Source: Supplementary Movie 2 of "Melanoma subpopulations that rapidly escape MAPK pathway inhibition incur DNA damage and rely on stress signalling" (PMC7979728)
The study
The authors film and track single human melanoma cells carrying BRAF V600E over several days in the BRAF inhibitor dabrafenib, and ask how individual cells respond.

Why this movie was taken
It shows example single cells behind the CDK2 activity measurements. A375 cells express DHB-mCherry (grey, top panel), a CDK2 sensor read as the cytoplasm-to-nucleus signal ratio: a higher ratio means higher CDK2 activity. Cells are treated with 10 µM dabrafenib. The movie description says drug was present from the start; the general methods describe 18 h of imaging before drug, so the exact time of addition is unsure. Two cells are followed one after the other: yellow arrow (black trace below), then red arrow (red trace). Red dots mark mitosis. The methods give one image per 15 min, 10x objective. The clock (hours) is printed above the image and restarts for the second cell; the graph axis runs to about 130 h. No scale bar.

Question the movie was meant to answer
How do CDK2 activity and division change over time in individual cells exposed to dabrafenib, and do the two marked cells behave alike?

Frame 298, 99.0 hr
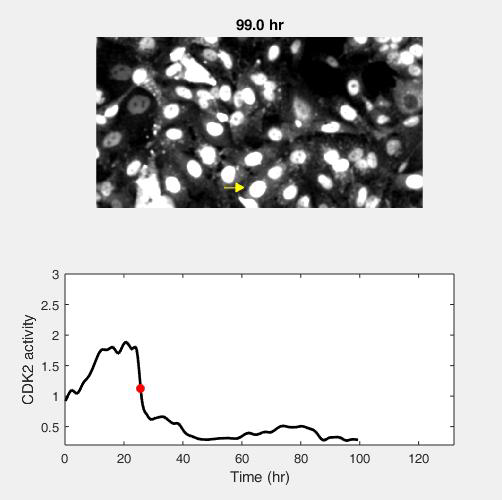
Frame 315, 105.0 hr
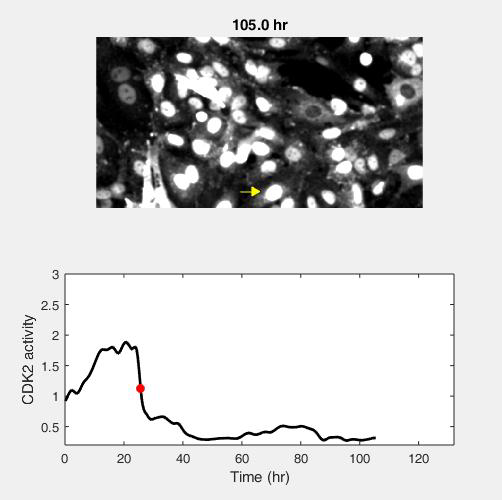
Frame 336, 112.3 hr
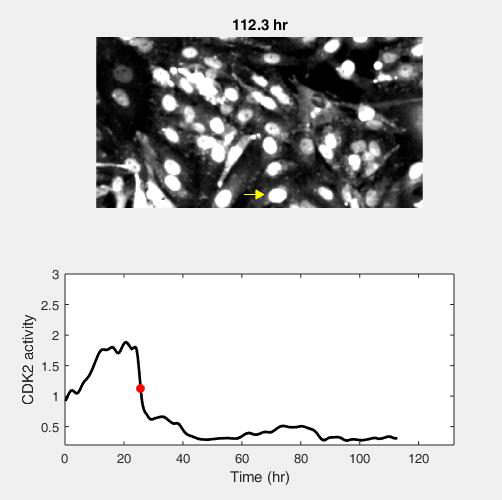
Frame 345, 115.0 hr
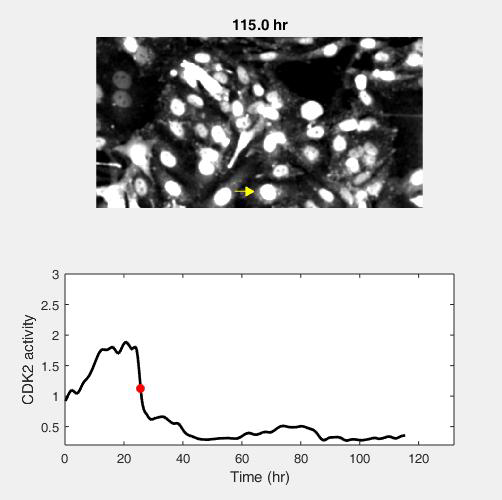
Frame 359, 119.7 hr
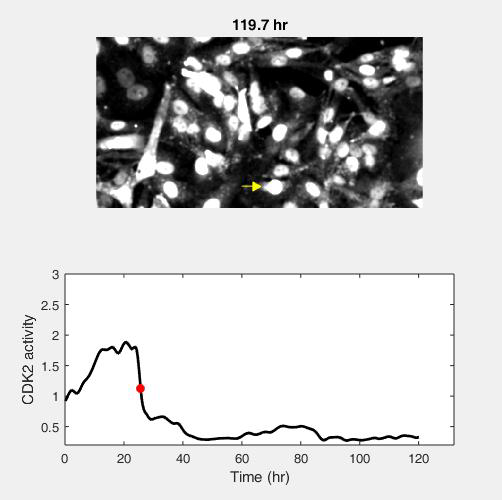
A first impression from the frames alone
Two close neighbours leave a long CDK2-low state within hours of each other, both beside open space. Frames: late in the drug record most cells hold DHB in the nucleus, yet a cell on each side of the same gap develops a dark nucleus at about 97-102 h. They round at about 110 h and 115 h. Inference: independent rare escape would not be expected to pair in space and time. A shared local cue (free edge, lower density, paracrine signal, material from dying cells) or shared ancestry could set the time of re-entry. One pair in one field may be chance.

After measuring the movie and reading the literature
Two drug-arrested melanoma cells restart, probably independently
Two of roughly 65 melanoma cells in one field restarted their cell cycle about five to seven hours apart after days of drug arrest, but they were not unusually close, did not look like sisters, and most cells near the same gap stayed arrested, so a shared cue is not shown and chance is the simpler reading.

First, what could not be done: the tests that would decide between a shared cue and chance (many wells, siblings removed, permuted labels, fresh gaps under drug) cannot be run on one field with two events.

In 10 µM dabrafenib most A375 cells hold the CDK2 sensor in the nucleus by about 60 h. The reader noticed two late exceptions beside a gap and proposed a shared cue.

The two exceptions, out of roughly 65 segmented nuclei, are real. The untracked right-hand cell goes from a bright nucleus (ratio about 0.2 at 84-90 h) to a dark one at about 97.7 h and rounds at 110.3 h. The tracked cell passes a ratio of 1 at about 102-104 h and rounds at 115 h. No cut or field-wide change explains this. The later frames listed as a second occurrence are the same footage.

The pairing is weaker than it looks. The cells are about 105 pixels apart, a third of the panel, and 33-39% of random pairs are as close. A lag within 6.5 h has probability 0.17-0.30. Both lie towards the gap (about 0.03-0.13), which does count against pure chance, but 11-24 nuclei are as near the gap and only these two restart. The tracked cell had bordered the gap for some two days first. Its density is low; its partner's is ordinary. Debris touched the tracked cell before its rise, but its partner only after.

Sisterhood is unlikely: back-tracking by eye gives separate births at about 15 h and 22 h. Older kinship is unknown.

In Movie 3B, at 1 µM, 7 of 58 points scored at one frame show no long-range clustering (P=0.50) and a weak near-neighbour excess (P=0.07). The closest pairs look like sisters, so siblings must be removed from any clustering test.

The source paper already raised the central idea. Its authors state that spatial correlations gave no evidence linking escapees to neighbours' cell-cycle entry, without a plot and without excluding longer treatment. Escape itself, 10% at this dose, is their main finding. Among papers I opened, PMC12469175 shows fate correlations by ancestry in another cancer line. An edge effect is all that remains, and it is untested.

My conclusion: two ordinary escape events, probably independent (about 70%), in a field selected because it held an escapee. Events, times and positions are seen; independence and every cause are inferred. A modest edge effect or cousin relationship is not excluded.

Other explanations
1. Free edge or low local density promotes re-entry (about 14%). For: edge percentiles 0.03-0.36; tracked cell has 1-3 nuclei within 40 px (median 4-5). Against: right-hand cell has 3-6, ordinary; most equally near nuclei stay arrested; the tracked cell bordered the gap from about 45 h yet rose only after about 92 h. Untested: any gap manipulation.

2. Shared ancestry (about 8%, cousins or further). Sisterhood looks excluded: by-eye back-tracking gives births at frames 45-47 (about 15 h) and frame 65 (about 22 h), separate mitoses. Tracking passes through overlapping cells and was not done blind. Kinship before filming is unknowable here.

3. Paracrine signal or dying-cell debris (about 5%). For: bright fragments touch the tracked cell from frame 257, before its rise, and lie inside or on it at frames 331-341. Against: at the right-hand cell obvious contact comes at about frame 309, after its rise; the authors' spatial test was negative.

4. Artefact, replaced cell, drift or drug refreshment (about 3%). No cut or field-wide change there. The 40-minute jump at frames 269-271 could hide an identity swap, but no bright nucleus reappears nearby. Refreshment at 48 h of drug would fall at clock 48 or 66 h, not 90-97 h.

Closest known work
- PMC7979728 (source; opened by keyword). Same: CDK2-low cells re-enter and divide in dabrafenib, and a spatial-correlation test found no neighbour link. Left over: free edges and this pair are not discussed in the passages read, and no spatial plot was found.
- PMC12469175 (opened by keyword). Same idea of fate shared through ancestry: fates correlate up to second cousins in HCT116 cells. Differs: colon line, genotoxic drug, death or survival and not time of re-entry.
- PMC2883709 (not opened; search excerpt only). A minor melanoma population retains cycling under BRAF inhibition; nothing spatial in the excerpt.
- Six searches returned no paper on free-edge escape from BRAF inhibition. What is left as new is an untested edge idea from 2 cells.

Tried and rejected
- Second pass as a repeat: rejected, median pixel difference 0.
- Sisters: rejected by back-tracking, by eye.
- Proximity beyond chance: rejected, 33-39% of random pairs as close.
- Movie 3B, frame 330 (64.5 h): 7 hand-marked dark nuclei of 58 points; mean nearest-neighbour distance 54.5 px against 78.8 permuted (P=0.07, against my reading); mean pair distance 174.9 against 174.3 (P=0.50). The two tightest pairs trace to adjacent nuclei that look like fresh sisters. Marking was not blind, one frame only, some automatic points doubled dark cells, and at least one plausible dark nucleus was left unmarked.
- Movie 4B: sparse, few clear re-entries, not scored. Movie 1: untreated and saturated late, no test.
- Measurements against independence, kept: both cells on the gap side (0.03-0.13), lag within 6.5 h (0.17-0.30), low density at the tracked cell, early debris contact.
- Not run: multi-well permutation, edge regression, sister and cousin statistics, gap-making.

